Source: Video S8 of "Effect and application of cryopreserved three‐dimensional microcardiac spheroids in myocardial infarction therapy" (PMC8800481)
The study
The authors make heart muscle cells (cardiomyocytes) from human pluripotent stem cells, select them using the surface protein CD71, form them into small spheroids, and test storage by freezing and transplantation into infarcted rat hearts.

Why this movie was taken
It belongs to the characterisation of the selected cells before spheroids are made. The text cites Videos S8 and S9 for CD71-positive cardiomyocytes from human induced pluripotent stem cells kept in culture for more than 70 days. It is a single panel of an attached cell layer in transmitted light (it looks like phase contrast), with no fluorescent marker visible. Scale bar 100 µm. No clock is printed; the frame interval and playback speed are not given, and many frames are repeats.

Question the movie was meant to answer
What do the cells look like after long culture, and is there any movement in the layer; if so, where, how regular and how coordinated?

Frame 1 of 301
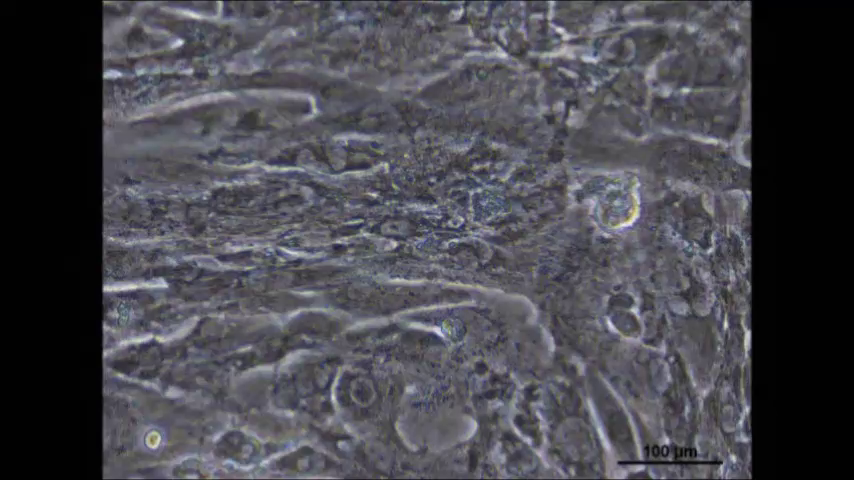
The cells form a long-established, attached layer, probably human pluripotent stem cell-derived cardiomyocytes selected by CD71, the transferrin receptor. The study's NKX2.5-eGFP recording is a separate movie, which favours this being the long-cultured layer, but nothing here labels cell type. In such cultures, immature cardiomyocytes commonly fire without a pacemaker. Each action potential opens L-type calcium channels, the entering calcium triggers further release from the sarcoplasmic reticulum, and calcium bound to troponin lets myosin pull on actin until the calcium is pumped away. Gap junctions can pass excitation between neighbours, while adhesions transmit the pull to passive cells. The movie therefore tests whether the aged layer still contracts, and whether its parts do so together.

The layer is now confluent and uneven. Elongated cells or fibre-like bundles run roughly parallel through a dense, granular central band, an arrangement that could direct shortening along one axis. Below it, broader, flatter cells show rounded nuclei and phase-bright edges; they may be spread cardiomyocytes or non-muscle cells, since phase contrast cannot separate them and sarcomeres are not resolved. A few rounded, refractile bodies on the layer are probably dying or loosely attached cells. A single frame cannot show whether the layer is contracted, relaxed or quiescent, so this serves as the starting position.

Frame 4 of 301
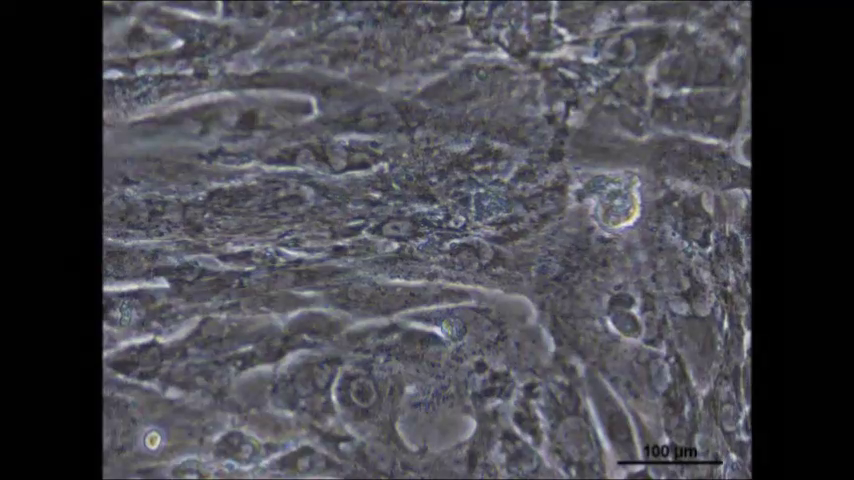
The fibre-rich central band is relaxing, so the first frame caught it shortened. Material in two stretches of the band about 150 µm apart slides outward along the bundles, and the distance between them grows by roughly 5 µm, or about 3%. Other parts of the layer let go in the same interval: a cluster beyond the band and a dark granular cell among the flat cells each shift by about 2 µm, in different directions. Even the flat cells beside the band move by a micrometre or so, although their outlines barely seem to change.

Different directions in different cells rule out a slip of the whole field and point to several contractile sites. As calcium is pumped back into the sarcoplasmic reticulum, troponin again blocks actin, myosin detaches, and stretched cytoskeleton, matrix and neighbours pull the cells out to resting length. The flat cells are probably carried passively, being stretched when the band shortens and released now. One relaxation does not yet show a rhythm.

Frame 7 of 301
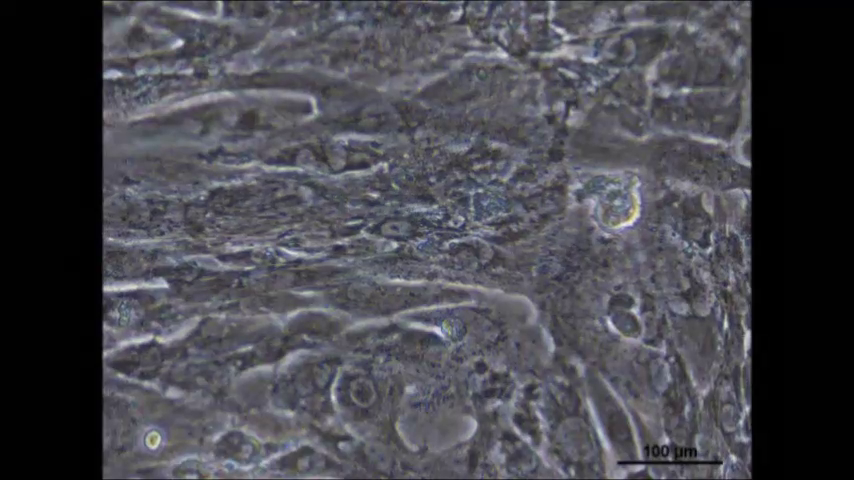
The layer is contracting again. The central band shortens along its bundles and has already regained about two thirds of the length change it gave up while relaxing, and the cluster beyond the band has moved fully back to its shortened position. This return at the same sites makes the earlier motion a real beat: a fresh rise in calcium is letting myosin pull on actin once more.

The parts do not move at quite the same moment. The dark granular cell among the flat cells is only about halfway through its pull, and the flat cells beside the band have hardly started. Excitation may reach some cardiomyocytes later through weaker or longer gap-junction paths, or they may shorten more slowly; flat cells that are only tugged would follow late because soft material takes time to transmit strain. The motion is a few micrometres at most, so nuclei and borders keep their general spacing to the eye.

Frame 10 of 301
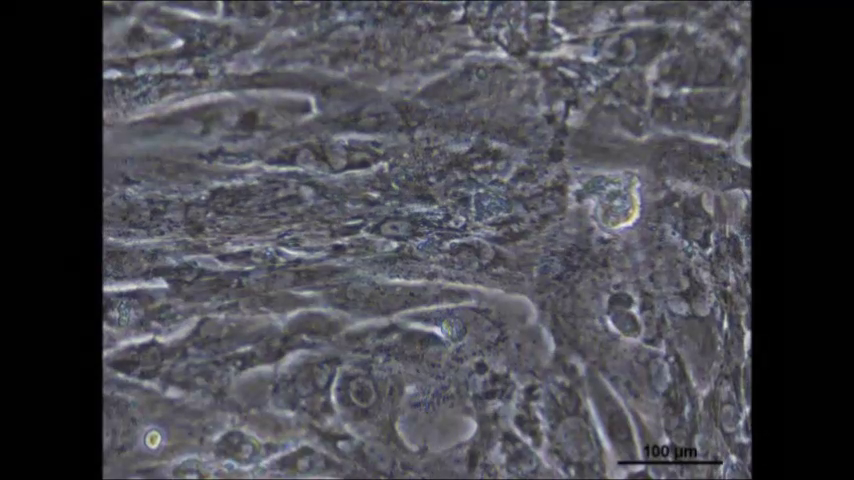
The beat has now reached the broad granular cell beside the fibre-rich band, which twitches strongly. Its fine granules draw together into a darker, more compact patch, and the paired vacuole-like bodies shift by nearly a micrometre toward the band. Material on opposite sides of the patch approaches, which a sideways tug from a neighbour would not readily produce, so this cell is probably shortening by its own sarcomeres.

The band is still shortened, and the dark granular cell among the flat cells has completed its pull. The flat cells beside the band have also been drawn along by a little over a micrometre, later than the band itself. Contraction is therefore spread over several sites that peak in close succession, which suggests that one excitation reaches them all, with short delays where coupling is poorer. The rounded flat-cell edge next to the granular cell stays almost in place, probably held by firm adhesions, so the force there is taken up with little movement.

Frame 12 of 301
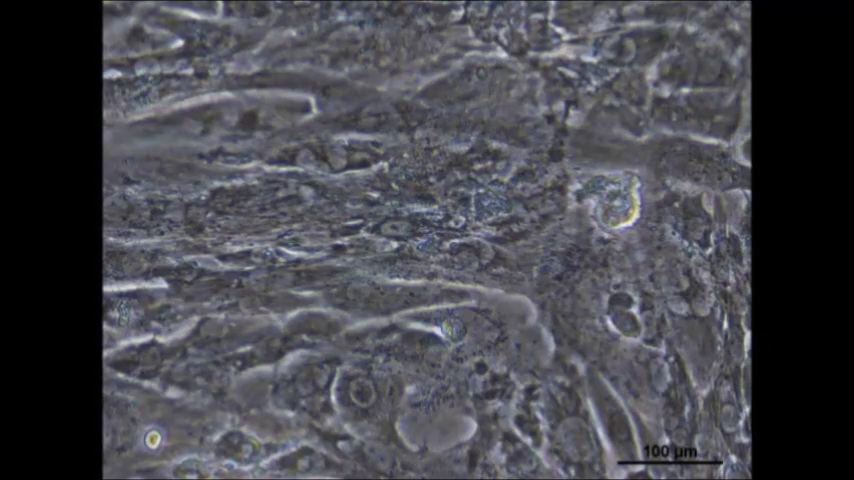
The layer is held at the height of the same contraction, with no further shortening and no relaxation yet. The band, the compact granular cell with its paired vacuoles, the dark granular cell among the flat cells and the flat cells themselves all keep the positions they had just reached. The small changes in granule sharpness do not come with any movement.

This stillness is therefore not rest between action potentials. The cells are shortened, so cytosolic calcium is probably still high enough for troponin to leave actin open to myosin. The interval appears to repeat a single camera image, so it says nothing about how long the contracted state really lasts. The next change should show whether all sites let go together.

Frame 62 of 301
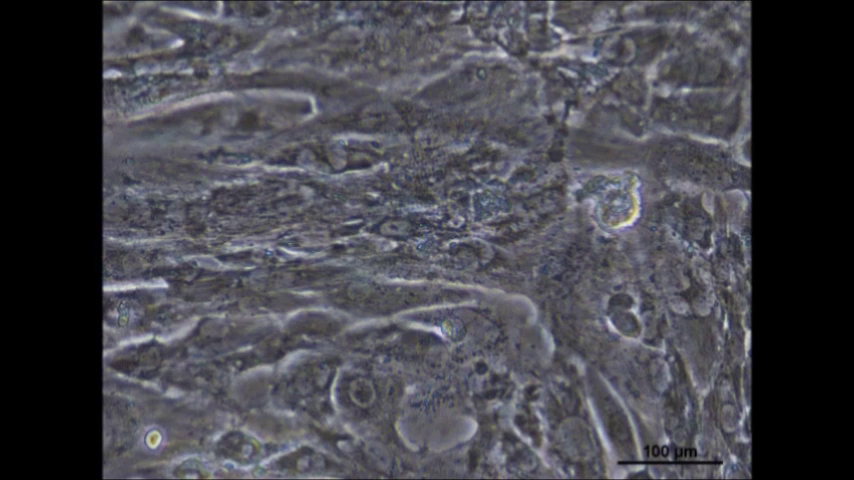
The layer is beating regularly: the band has shortened and relaxed about five more times, once every 10 or 11 frames, and is again near full shortening. The cluster beyond the band and the dark granular cell among the flat cells keep the same rhythm. Because this moment falls at the same phase as the last one viewed, the bundles and borders look as if nothing had happened.

The granular cell beside the band behaves differently. It compacted strongly near frames 31 and 53, but on the beats between, including the present one, its granules stay loose and its vacuoles shift only slightly. It answers about every second beat of the band. Probably the excitation reaches it through a weak junction, or it recovers too slowly to fire each time, giving a two-to-one response; a slower pacemaker of its own, entrained by the band, is another possibility. Each contraction fully reverses, so calcium is cleared and elastic recoil restores length after every beat.

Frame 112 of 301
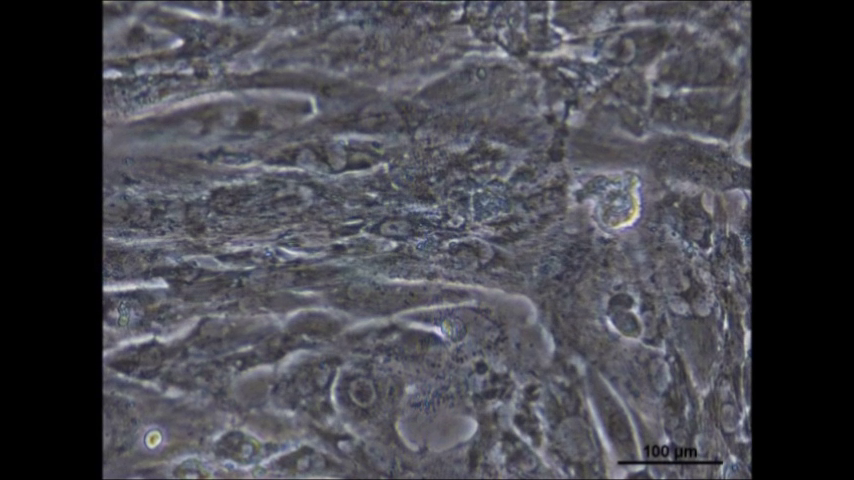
The band has gone through about five more beats at an unchanged interval and is once more fully shortened. Its oval cell body is carried a few micrometres along the bundles in each beat, yet it sits where it did before because the layer has been caught at the same phase. Full return after every beat argues against contracture, fatigue or remodelling: calcium is being cleared, myosin is releasing actin, and matrix and neighbours are pulling the cells back out.

The granular cell beside the band still follows every second beat. It compacted near frames 72 and 93 and is compacting again now, while on the intervening beats it is only slightly tugged. The band's own beats do not alternate in strength in this way, so the skipping arises at or near the granular cell, probably at a poorly conducting junction or in a cell that recovers slowly. This is indirect, since motion reports neither voltage nor calcium.

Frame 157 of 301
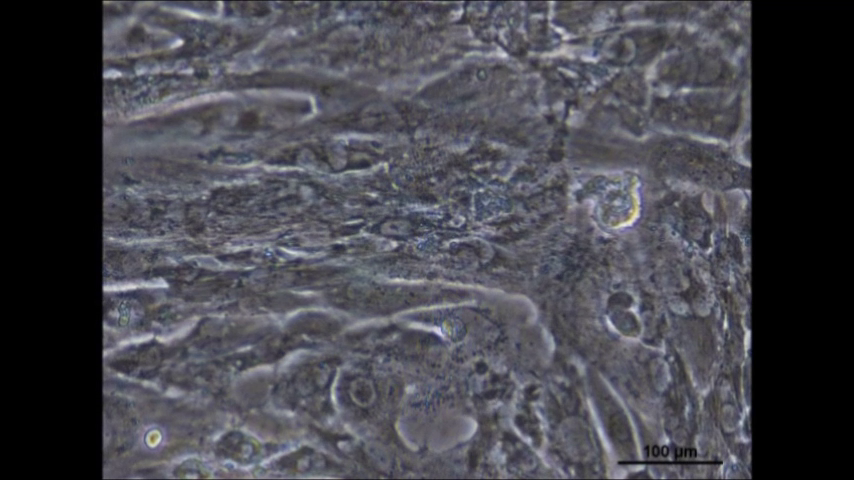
The granular cell beside the fibre-rich band gives one of its strongest twitches while the band is fully shortened. Its granules draw together and darken, and the paired vacuoles are displaced by about one and a half micrometres toward the band. It last compacted near frame 134, two band beats ago, so the two-to-one pattern holds, while the band has kept its interval of 10 to 11 frames through four more beats.

Brief calcium-triggered shortening within this cell fits best, because material closes in on the patch from opposite sides and not from one side only. Its twitch peaks slightly after the band's, as expected if excitation or pull arrives from there. The cluster beyond the band and the dark granular cell among the flat cells contract on every beat. The flat cells move too, but by only about a micrometre and mostly as if stretched between the shortening sites; firm adhesions probably keep their borders nearly still. The activity is therefore layer-wide in timing but very uneven in strength.

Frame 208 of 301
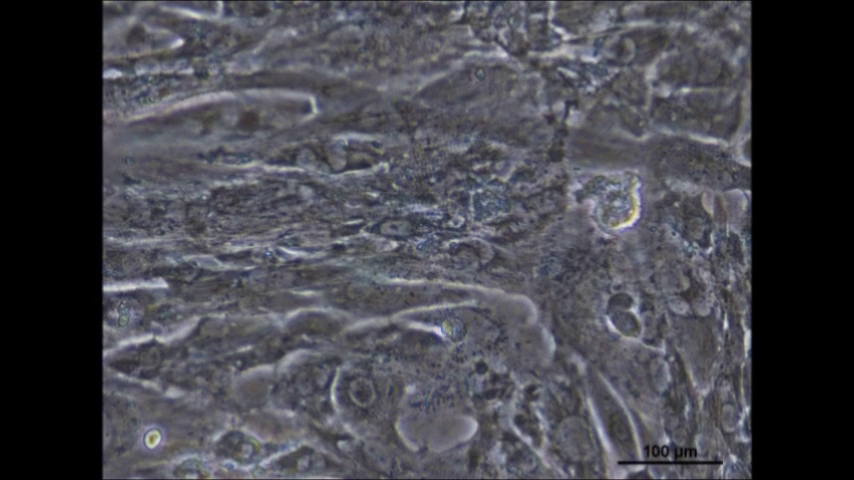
The layer is shortened again after about five further band beats, and the granular cell beside the band is compacted with it. The band keeps its interval and its excursion, with no fatigue or growing contracture. The same is true of the other contracting sites, so calcium release and clearance must be balanced from beat to beat.

The granular cell, however, has slipped in its pattern. After the strong twitch near frame 157 it contracted only weakly near frame 178 and strongly at about frame 188, three band beats after the last strong one; from there it returned to every second beat, including this one. The band shows no extra or missing beat at that time, so the irregularity belongs to the granular cell or its connection. A junction working near the limit of conduction could fail twice in a row, and a cell that recovers slowly or carries its own slower pacemaker could also drop and regain step. Its paired vacuoles move by about a micrometre and come back, so nothing has been lastingly displaced.

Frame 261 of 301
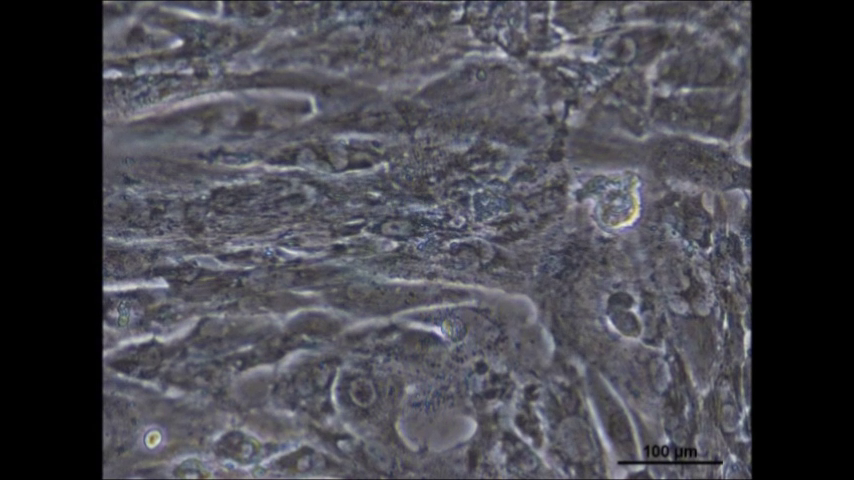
The granular cell beside the band twitches strongly again after an unsteady stretch, while the band keeps beating without a change of pace. The cell gave a weak twitch near frame 228, then almost none on the next two band beats, and now compacts into a darker patch with its vacuoles drawn toward the band. The gap of three band beats is another slip in its usual every-second-beat response.

The band has meanwhile completed about five evenly spaced beats and is just past its fullest shortening. Strong twitches of the granular cell come shortly after the band's peak, so it is probably driven from the band and does not beat independently, although an entrained local pacemaker is not excluded. Failed or partial excitation across a weak junction would explain both the weak and the missing twitches. The flat cells still follow each band beat by about a micrometre, somewhat late, which fits passive stretching or slower contraction. There is no sustained contracture or remodelling.

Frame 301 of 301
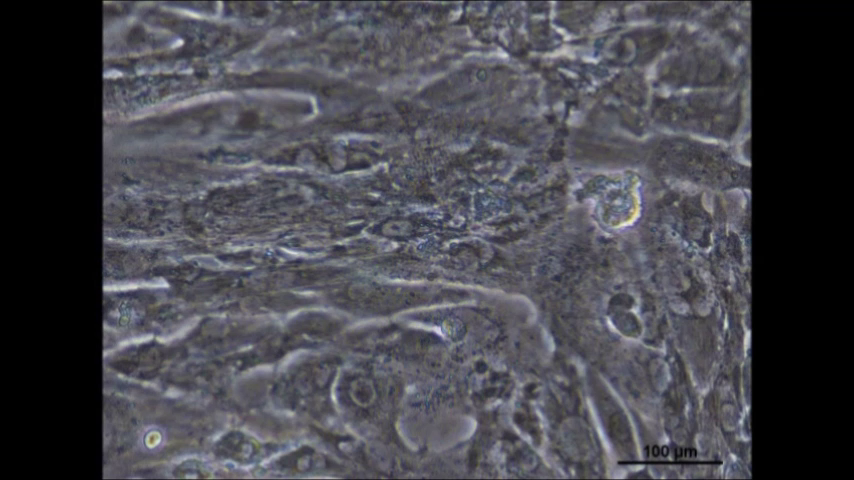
The layer ends the movie still beating, and is probably starting its next contraction. Three more band beats have followed, near frames 269, 280 and 290, and the band is now between its relaxed and shortened positions. The granular cell beside it twitched once, at about frame 280, and skipped the beats on either side. The crisper granules in the very last frame come without movement, so they do not mark shortening.

Over the whole recording the band has contracted about 29 times at an almost constant interval, with no loss of excursion. Calcium cycling and elastic recoil are therefore dependable in these cells, and the oval cell body, vacuoles and flat-cell borders return to their places after each beat. Several sites share this rhythm with short lags, which suggests electrical coupling or a common driver, although only voltage or calcium imaging would show it. The granular cell's partial response marks a place where that coordination is incomplete. There is no sign of contracture or detachment.

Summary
Immature cardiomyocytes can fire without a pacemaker: calcium enters, engages myosin on actin, and is then cleared so that elastic elements restore cell length. This aged layer is probably such a culture, but no marker or sarcomere pattern confirms it. Aligned bundles form a dense central band beside broad, flat cells. The layer beats from the first frame to the last: about 29 contractions of the band, one every 10.4 frames on average, with no loss of excursion. In each, two stretches of the band about 150 µm apart approach by some 5 µm (roughly 3–4%), and shortening lasts about half the cycle. A cluster beyond the band and a dark granular cell among the flat cells contract in the same rhythm. The granular cell beside the band instead contracts strongly on about every second beat, with slips near frames 178–188 and 239–261. Many of the viewed moments (frames 1, 12, 62, 112, 157, 208, 261) fall near full shortening, which made the layer look still. At frame 301 there is no contracture, detachment or lasting remodelling.

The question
The movie answers it for place, regularity and coordination, but not for rate in real time. The cells remain attached, confluent and heterogeneous. Movement is small but widespread: 2–3 µm at the main sites and about a micrometre in the flat cells, in different directions, so it is not a shift of the field. The rhythm is steady; measured timing scatters by less than one frame, which the repeated frames alone could largely produce. The supplied kymograph's alternations are this beat sampled by repeated images, and their uneven spacing is not evidence of arrhythmia. Coordination is good across most sites, with the dark granular cell and the flat cells moving about a tenth to a fifth of a cycle after the band. It is incomplete in the granular cell beside the band. No beats per minute can be given because playback speed is unknown, and neither electrical coupling, culture age nor cell identity was measured here.

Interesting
First, the granular cell beside the band responds to about every second beat while the band itself does not alternate. A weak junction, slow recovery or an entrained local pacemaker could each do this. I am confident in the skipping, not its cause. Voltage and calcium imaging with pacing at slower and faster rates, then connexin-43 staining of the same field, would separate these: slower pacing should restore one-to-one following if recovery or conduction is limiting.

Second, some sites lag the band. They may be excited late through poorly conducting cells, shorten more slowly, or be pulled passively. In cultured networks, adding fibroblasts between cardiomyocytes slows propagation and can let synchrony lapse and recover (PMC3123623). I am fairly sure of the lag, less so of its meaning. High-speed calcium imaging, with troponin T and vimentin staining, would test it.

Third, the granular cell keeps large paired vacuole-like bodies throughout, and a nearby cell contains clustered rounded bodies, possibly several nuclei. These could reflect stress, ageing or failed cytokinesis. I am fairly sure the bodies persist, but unsure what they are. DNA, membrane and lysosome dyes, compared between young and old cultures, would identify them.

